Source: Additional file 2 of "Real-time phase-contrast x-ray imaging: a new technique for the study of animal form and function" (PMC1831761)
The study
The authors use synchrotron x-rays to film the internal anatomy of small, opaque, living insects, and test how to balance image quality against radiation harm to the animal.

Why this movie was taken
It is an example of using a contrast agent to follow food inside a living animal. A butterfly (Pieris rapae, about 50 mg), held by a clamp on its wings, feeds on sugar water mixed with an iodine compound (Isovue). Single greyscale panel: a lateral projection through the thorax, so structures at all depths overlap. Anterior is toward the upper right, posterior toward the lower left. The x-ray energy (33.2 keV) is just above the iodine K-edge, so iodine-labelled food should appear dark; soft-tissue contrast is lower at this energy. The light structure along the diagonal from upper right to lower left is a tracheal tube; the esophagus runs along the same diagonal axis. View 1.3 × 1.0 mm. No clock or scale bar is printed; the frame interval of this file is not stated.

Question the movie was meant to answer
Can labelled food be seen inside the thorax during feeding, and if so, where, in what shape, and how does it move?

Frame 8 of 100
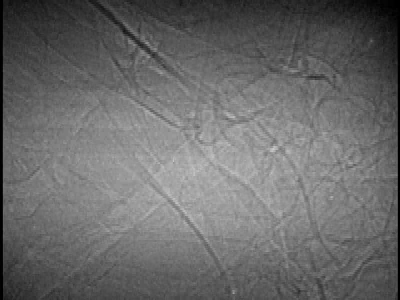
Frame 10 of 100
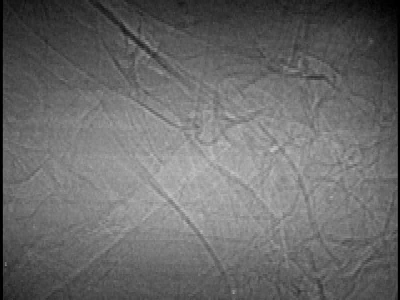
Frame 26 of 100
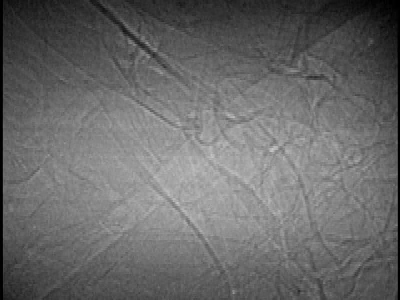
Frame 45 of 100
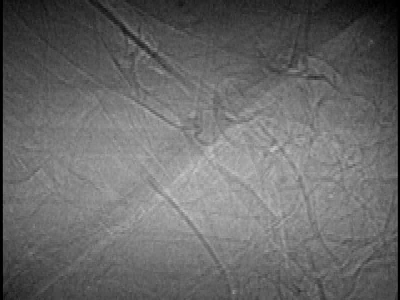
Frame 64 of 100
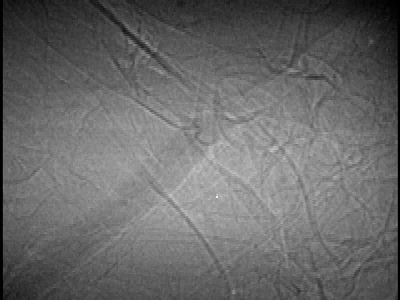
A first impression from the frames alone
Food appears at the abdominal end before the swallowed front arrives. Seen: the notes record a second shadow entering from the abdominal side from about frame 29 and advancing headward by about 0.2 mm, while undarkened tube still separates it from the main front at frame 40. In the contact sheets the posterior darkening in frames 37-43 is faint. Inference: backflow of an earlier meal from the foregut or crop, perhaps because the posterior tube relaxes ahead of the bolus, as in receptive relaxation known from other guts. A thin film running ahead and then pooling is an alternative. If true, opening of the posterior esophagus would be anticipatory rather than forced by the arriving fluid.

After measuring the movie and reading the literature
Swallowed food flows back to meet next gulp
In one gulp filmed in one drinking butterfly, iodine-labelled fluid entered the visible part of the gullet from the rear and crept about 0.3 mm toward the head, joining the new gulp well before that gulp's front could have reached the spot.

Limits first: this is one gulp in one butterfly. The tests that would settle the cause (several gulps, crop and thorax together, alternate labelling) cannot be run on these files.

A butterfly's gullet is usually pictured as a flat tube that each gulp opens on its way back, and this paper says the esophagus "is collapsed until the bolus passes through". In this event the rear of the view behaves differently.

The new gulp enters at upper right by about frame 18-20. At about frame 28-29 a second dark wedge appears at the opposite end, widest at the edge and tapering toward the head. It grows headward for 0.26-0.3 mm at 12-18 um per frame, while the main front comes the other way at 35-38 um per frame. They meet 0.33-0.36 mm from the rear edge around frames 43-46, the last place to darken. The rear held food about 25 frames before the main front, at its measured speed, would have arrived.

The signal is 6.5 standard deviations above bolus-free frames, and five sham positions, including the mirrored corner, are flat. Width and absorbance resemble the new bolus, so it is very probably iodine. Nearby tissue does not shift at onset.

The main rival is a thin film that runs ahead and pools. A narrow line does lead the front by 0.1-0.2 mm. Farther ahead, however, the gap exceeds the null by only 0.025 +/- 0.023 per pixel, against 2.9 for the bolus. To feed the wedge, a film at the upper limit would have to move about 13 times faster than the front (inference). Backflow of earlier-swallowed fluid is the better account, at about 80%, though its source lies out of view.

The first reader's further step, anticipatory relaxation, is untested. A squeeze of the crop or rear foregut, or a body-pressure pulse, would look the same; in the paper's beetle movie esophageal contents shuttle both ways. No reflux above noise occurs without a bolus, which fits a link to the arriving gulp but cannot prove one. "Abdominal end" is too strong: the view is within the thorax.

The paper neither marks nor mentions the second front. The nearest result is its own beetle observation. The mosquito x-ray study I opened assumes no esophageal backflow, and the butterfly pump study stays in the head. Headward foregut flow in insects is not surprising in itself, so this is a new case of a known kind that qualifies one sentence in the source.

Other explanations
1. Thin film running ahead and pooling (about 10%). For: a narrow dark line leads the main front by about 0.1-0.2 mm, s=190-280 px. Against: the wedge gains 10.5 units/frame (frames 29-39) while the gap holds at most about 0.07 units/px (mean + 2 se), so a film would need about 150 px/frame, some 13 times the front's speed (inference). A similar line behind the bolus integrates to about zero, so it may be largely a phase-contrast edge. A film below detection moving very fast is not strictly excluded.
2. Tissue or tracheal movement, flicker, vignetting (about 3%). Against: follows the gut, merges with the bolus, iodine-level contrast, no local shift at onset, 5 of 5 shams flat.
3. Unlisted causes (about 7%).
Nested under backflow, cause only: 
- anticipatory relaxation (about 25%). For: the rear tube fills before the front arrives; no reflux above noise in frames 1-27 or 87-100. Against: pressurised fluid from behind would open the tube equally; one event cannot show timing is linked.
- crop/rear-foregut contraction or haemolymph pressure pulse (about 55% jointly). For: beetle esophageal contents shuttle during tracheal compression. Against: no matching tissue or tracheal movement in this view at frames 28-40.

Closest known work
Nearest: PMC1831761 (source, opened): beetle esophageal bubble and particles move both ways with tracheal compression. Same: headward movement of esophageal contents. Differs: beetle, no liquid bolus, no merging of two fronts.
PMC5861067 (opened): burst-mode drinking in mosquitoes, synchrotron x-ray. Same: method, drinking. Differs: pumps in the head; backflow described is out through the food canal, and its model ASSUMES none in the esophagus.
PMC11597405 (opened): butterfly and moth buccal pump and valve; no thoracic esophagus.
PMC8786162 (opened): in the human esophagus distension precedes contraction in a swallow; like the relaxation idea, but no headward flow of older food, and not an insect.
PMC3429060 (opened): locust frontal and hypocerebral ganglia drive the foregut; a possible control route, no flow imaging.
PMC11418177 (opened): hawkmoth ventilation; no match for the foregut words searched.
Left as new: labelled fluid re-entering a butterfly's thoracic esophagus and joining the next bolus. Nine searches found no report; older paywalled work was not reachable.

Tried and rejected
- Scripts that failed on an import and on syntax; redone.
- Uncorrected absorbance is dominated by rolling horizontal flicker; replaced by lateral-baseline subtraction.
- "Contiguous from edge" front detection returned zero posterior extent in nearly every frame because of the noisy corner; replaced by threshold crossing per position.
- Narrow-peak film test: edge fringes make its null too high; replaced by integrated signal.
- First shams: three of four fell outside the image; replaced by five valid ones.
- Automatic tracking of the beetle bubble was erratic; positions read from kymograph and frames.
- My first draft named PMC5861067 as a reflux review; it is the mosquito paper. Corrected.
- Noise was first quoted from frames 1-15 only; the wider bolus-free sample is noisier and is used here.

